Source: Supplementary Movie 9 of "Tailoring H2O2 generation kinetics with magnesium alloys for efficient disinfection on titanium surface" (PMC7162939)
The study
The authors join titanium to magnesium or a magnesium alloy (with 3 wt% Zn or 3 wt% Ca), a pairing intended to produce hydrogen peroxide near the titanium, and test these materials on E. coli and on transgenic zebrafish embryos.

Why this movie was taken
It belongs to a set of heart recordings (Movies 7 to 10: untreated control, Mg-3wt%Zn, pure Mg, Mg-3wt%Ca). By that order this is the pure Mg embryo. The legend is unclear on whether titanium was attached in this set; a separate set (Movies 11 to 14) names the Ti-Mg pairs. It shows one live Tg(cmlc2:EGFP) embryo at 72 hours post-fertilization; green is EGFP in cardiac tissue. In the methods, embryos were exposed to Ti-Mg materials for 2 h starting at 6 hours post-fertilization. Single panel, fluorescence on a dark background. No clock or scale bar is visible in the frames supplied; frame interval and orientation are not stated.

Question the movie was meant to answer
What do the shape and beating of the heart look like in an embryo incubated with this material?

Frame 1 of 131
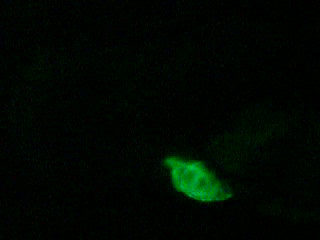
The working muscle of a zebrafish heart is what glows here: the cmlc2 (myl7) promoter, which drives a myosin light chain gene, makes cardiomyocytes of both chambers produce EGFP, while blood and most surrounding tissue stay dark. At 72 hours a normal heart has looped, so that atrium and ventricle lie partly side by side. Pacemaker cells at the venous pole start each beat; excitation crosses the atrium, pauses at the atrioventricular canal, then sweeps the ventricle, and valve-forming tissue at the canal limits backflow.

Exposure was brief and early, 6 to 8 hours post-fertilization, during gastrulation and before a heart tube exists. The test is therefore whether that chemical challenge left a lasting defect in how heart precursors built the organ, or in its rhythm.

In this embryo, cardiomyocytes have differentiated and assembled into one compact, continuous heart, tapered at both ends. Brighter muscle edges surround two dimmer areas, probably blood-filled lumen, with a brighter band between them that could be the atrioventricular junction or overlapping walls. Very faint tissue glow outlines what is probably the yolk just beyond one tip and the head on the other side. Venous blood returns over the yolk and the outflow tract points headward, so the tip at the yolk is probably the inflow pole and the narrow projection toward the head the outflow. A single frame shows neither contraction phase nor rhythm, so beating remains to be seen.

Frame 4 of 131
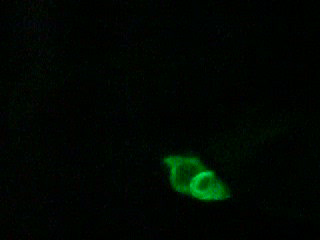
The heart is beating, and its two chambers are working in opposition: the one on the yolk side contracts while its neighbour, which bears the projection toward the head, opens. The contracting chamber's wall pulls in from a broad oval that overlapped its partner to a compact, thick ring around a small lumen. The neighbour truly expands rather than merely being uncovered, because its free wall moves outward and its upper margin rises as its wide dark interior appears. EGFP brightens in the ring probably because shortening cardiomyocytes pack the same protein into a thicker wall; new expression would be far too slow, and the rest of the heart does not brighten with it. Calcium-triggered sliding of actin and myosin presumably drives the squeeze.

The yolk-side position favours atrial contraction filling the ventricle. Ventricular ejection while the atrium refills would look similar, however, and no blood is visible to settle it. Both outer ends end up close to where they began, consistent with poles anchored to the vessels. The bright band I noted earlier now looks more like this chamber's wall overlapping its neighbour than the atrioventricular junction. Contractility has survived, but regularity needs further beats.

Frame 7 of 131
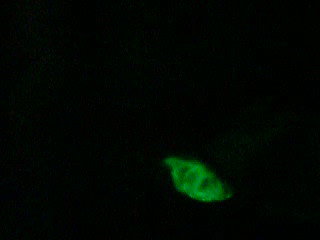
The chamber that had squeezed down is now relaxing and refilling. Its thick, bright ring opens into a broad, dimmer oval that again overlaps its neighbour, and most of this change comes early in the interval, with only slight widening afterwards. Cardiomyocytes are probably pumping calcium back into their stores and releasing their actin–myosin cross-bridges, so the wall stretches as blood enters. EGFP is far too stable to be lost this fast, so the dimming supports wall packing as the cause of the earlier brightening, though a shift in focus could contribute.

The neighbour is now contracting. Its free wall, on the side that nothing overlaps, moves inward, its upper margin sinks and its lumen narrows. Overlap exaggerates the narrowing of the lumen but cannot move the far wall. The neighbour's contraction therefore follows the yolk-side chamber's squeeze, as expected if the yolk-side chamber is the atrium and the neighbour the ventricle, although I cannot see blood move between them.

The heart has returned to nearly its opening shape, so its muscle both shortens and recovers. One cycle does not establish a rhythm or show whether exposure changed it.

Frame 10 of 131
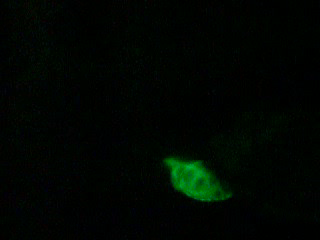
The heart has entered its quiet filling phase, and neither chamber is squeezing. The neighbour has finished contracting: its free wall, which had moved inward, is drifting back out, so this chamber is relaxing and probably beginning to refill. The yolk-side chamber stays broad and reaches slightly further over its neighbour.

At the yolk pole the muscle becomes thin and dim around a small dark pocket, while the tip itself stays in place. Thin wall around a dark space is what a blood-filled inflow region would show, so this chamber is probably still receiving venous blood. The shrinking dark spot at the heart's middle is not evidence of contraction, because it gets smaller while this chamber is broad; overlying walls probably blur it.

A notch and small peak sharpen along the upper margin, perhaps where the chambers meet at the atrioventricular groove. The small amount of change over this interval, compared with the abrupt squeeze before it, fits passive filling between beats. Blood direction remains unseen.

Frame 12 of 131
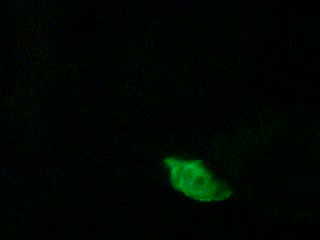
The first change after the quiet phase comes at the yolk pole. There the thin, dim lobe with its dark pocket becomes rounder and more evenly lit, while the rest of the heart changes little. This could be the last of the venous filling or the first thickening of muscle as the next contraction starts there. In zebrafish, contraction begins in the inflow region, continues through the atrium and reaches the ventricle last (PMC3473062), so a lead at this end would fit a venous pole.

The yolk-side chamber is broad and full, and the neighbour's free wall has moved a little further out, so both chambers are relaxed and near the end of filling. A change at the yolk pole before any other favours that chamber as the atrium, with the neighbour as ventricle and its projection as the outflow pole. This is still a guess, because no blood is visible and a slight tilt could also round the tip. The test is whether the yolk-side chamber contracts next and its neighbour after it.

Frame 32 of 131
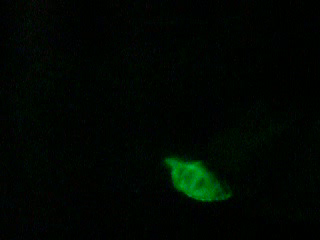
The heart is repeating its beat with the same shape changes, so contraction is sustained. The yolk-side chamber's cardiomyocytes squeeze from a broad oval into a thick, bright ring within about two frames. The wall then reopens, fastest over the next two to four frames, and stays broad for the rest of a cycle of 11 to 12 frames. As the ring tightens, the chamber bearing the narrow projection widens around a dark lumen. It then contracts in turn: its free wall moves inward as the ring chamber refills, before drifting back out. This order is consistent with blood passing from the ring chamber to its neighbour, though no blood is visible.

The ring gathers beside the tip at the yolk, as in the first beat, so the earlier guess that this chamber is the atrium has passed its test: it contracted next, and its neighbour followed. Its thick wall is no argument either way, since a contracted chamber of either kind thickens.

The lobe at the yolk pole is narrower than before, best read as a different beat phase. Anchorage and overall form are unchanged, with no visible dilation or failure. Rate cannot be given without timing, nor an exposure effect without the control.

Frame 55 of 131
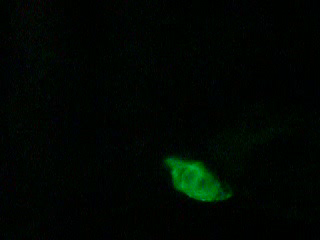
The heart is still beating with the same sequence and has returned to almost the same filled form, so neither the tissue nor its coordination visibly changed over roughly two cycles. Contraction is abrupt. The ring-forming chamber overlaps its neighbour most just before it squeezes, leaving only a narrow crescent of the neighbour uncovered. Its cardiomyocytes then shorten within about three frames into a thick, bright ring while the neighbour opens around a large dark lumen.

Reopening is fastest over the first few frames, then slower widening continues for much of the cycle. That asymmetry fits fast activation of the muscle, followed by relaxation and gradual filling. The neighbour's free wall moves inward as the ring chamber reopens, so the two chambers contract in turn, although overlap exaggerates the narrowing of its lumen.

A dark pocket near the tip at the yolk reappears during refilling, as in an earlier beat, so it is probably lumen at that pole. It grows while the ring chamber fills and is gone when that chamber squeezes. An outflow would be expected to distend during the squeeze, so this is better explained as inflow. No dilation, arrest or obvious skipped contraction appears in the beats sampled here.

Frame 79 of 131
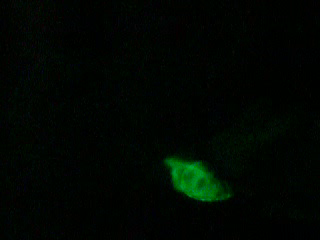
The heart's form and beat have stayed stable: its filled shape has nearly returned, both poles hold their places between beats, and neither chamber looks stretched or arrested. The same shape also comes back after about 11 frames, matching the earlier cycle and consistent with a steady pacemaker, although too few beats are sampled to exclude irregularity.

The ring-forming chamber reopens over about three frames after its squeeze, changes more slowly for much of the cycle, then looks abruptly fuller just before contracting. The lobe at the yolk pole narrows to a point at the same moment and its dark pocket disappears. The simplest reading is that muscle at the venous end contracts first and pushes blood forward into the rest of the chamber. The neighbour is reduced to a crescent then, but its free wall does not move inward, so it is being overlapped rather than contracting. An atrial kick from the neighbour is therefore unlikely. This favours the ring chamber as atrium and the neighbour as ventricle, which opens as the ring tightens. In zebrafish, atrial contraction is the main determinant of ventricular filling (PMC8771564). Twisting of the heart could still mimic part of this, and no blood is visible.

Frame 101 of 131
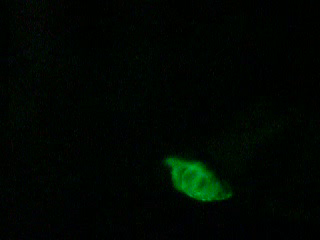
The heart has changed very little over about two more beats: the filled form of frame 79 returns twice, each time after about 11 frames, which again fits a steady pacemaker. Small differences in lumen outline are no larger than a slight phase offset would give. Both poles return to their places and neither chamber has dilated, so I see no sign of fatigue or failing conduction.

The two beats in this interval catch the start of contraction at slightly different moments. In one, the ring-forming chamber is at its broadest and the lobe at the yolk pole has already begun to narrow and brighten. In the other, caught slightly earlier, the lobe is still blunt, and it is a thin point by the next new image, when the ring is tightening. The lobe therefore begins to shorten no later than the ring, and perhaps slightly before it. Contraction starting at the yolk end and spreading through the ring chamber is what an atrium with its pacemaker at the venous pole would do. The neighbour contracts only after the ring has formed, as a ventricle should. Too few images fall in each squeeze to time the wave within a single beat.

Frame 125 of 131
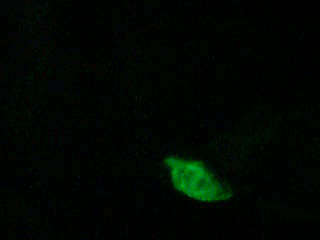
The heart has kept its form and beat through about two more cycles. The state at frame 125 closely matches the one 11 frames earlier, again fitting a steady pacemaker, and the small lumen differences from frame 101 are what a phase offset would give.

In the latest beat, the lobe at the yolk pole is already narrowed to a point when the ring-forming chamber is broadest. That chamber's cardiomyocytes then contract within about two frames into a thick ring while the neighbour opens. As the ring relaxes, the lobe widens while the neighbour's lumen is still large, and just afterwards the neighbour's free wall moves inward. The ring chamber thus begins to refill from the yolk side as its neighbour starts to contract, which is the alternation expected of an atrium and the ventricle downstream of it.

The order in this beat, from yolk pole to ring to neighbour, supports the ring chamber as atrium, though without visible blood it remains an inference.

Both chambers contract and recover without visible dilation or arrest, so no gross failure is evident. Subtler effects need the control, timing and more embryos.

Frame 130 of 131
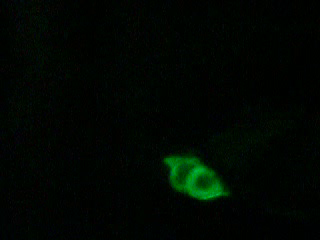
The heart ends the recording in another contraction with the same sequence. After a quiet phase through frame 127, the ring-forming chamber looks fuller in the next image and covers all but a crescent of its neighbour, while the lobe at the yolk pole starts to round up and brighten. Its cardiomyocytes then shorten into a thick, bright ring, the lobe thins to a point, and the neighbour reopens around a dark lumen. The recording stops before the ring is fully tight.

The lobe brightens as it narrows, just as the ring does, so it is probably muscle of the same chamber, at its venous end. The neighbour's free wall moves outward, not inward, while the ring chamber looks fuller, so the neighbour is filling rather than pumping at that moment. Together with the yolk beyond the lobe, this favours the ring chamber as atrium and the neighbour as ventricle, although overlap and the absence of visible blood leave some doubt.

The dark centre is small when this chamber is broad and larger when it contracts, probably because overlying walls blur it.

Both chambers still change shape in alternation, with no visible arrest. Rate and any exposure effect need timing and the control.

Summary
EGFP driven by the cmlc2 promoter marks cardiomyocytes, whose shortening and relaxation reshape a heart of two adjoining, partly overlapping chambers. Faint tissue glow suggests a side view, with the yolk beyond one tip and the head beyond the narrow projection. The filled form (frames 1, 10, 32, 101) gives way once per beat to a compact, thick-walled ring in the yolk-side chamber, while its neighbour opens around a dark lumen (frames 4, 130). There are 12 such contractions, the first near frame 3 and the last under way at the end, spaced about 11.6 frames apart. Only 83 of the 131 frames are distinct images, so each beat is sampled about seven times. Laid over one another, the beats give one order: the lobe at the yolk pole narrows, the ring chamber squeezes, the neighbour opens, and then the neighbour's free wall moves inward as the ring chamber refills over about half the cycle. This is consistent with a regular pacemaker at the venous pole driving atrium, then ventricle. The ring chamber is therefore more likely the atrium and the neighbour the ventricle, though neither electrical activity nor blood is visible. Overall form hardly changed.

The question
The movie answers this partly. The embryo has a compact, continuous heart with two chambers side by side, as expected after looping, and no obvious dilation or collapse (frames 1, 32, 101). Both chambers contract in turn, shown best by the filled form at frame 101 against the ring at frame 130. Spacing is regular to within about a frame, with no dropped beat, arrest or obvious alternation in strength. The untreated embryo of the same set (Movie 7) shows the same ring, the same opening of the neighbour and the same slow refilling. Its beat spans about 6.9 distinct images against 7.3 here, a difference that means little for single embryos without known timing. Beats per minute, ejection and flow direction cannot be given without timing, scale or visible blood. One embryo per condition cannot show whether the material altered the heart, nor whether titanium was present.

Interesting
First, the lobe at the yolk pole fills during the quiet phase, then narrows and brightens just before or as the ring forms (frames 104, 117, 128). It is probably the inflow end of the atrium contracting first, as in zebrafish generally (PMC3473062). I am fairly sure of the order, which repeats across beats, and less sure of the identity, since a contracted ventricle could also make a bright ring. Chamber-specific myosin labels or calcium imaging would decide.

Second, the neighbour opens suddenly, its upper margin rising and its free wall staying out, as the ring tightens (frames 4, 130). This fits ventricular filling by atrial contraction, the main source of filling in zebrafish (PMC8771564), although mechanical pulling by the ring chamber could contribute. Labelled red cells, or stopping the ring chamber alone optogenetically, would separate the two.

Third, the neighbour seems to be pressed into a crescent just before each squeeze (frames 82, 117), yet its free wall is not moving inward. The crescent is therefore probably overlap by the full ring chamber rather than contraction of the neighbour. Light-sheet imaging of both chambers in depth would test this.

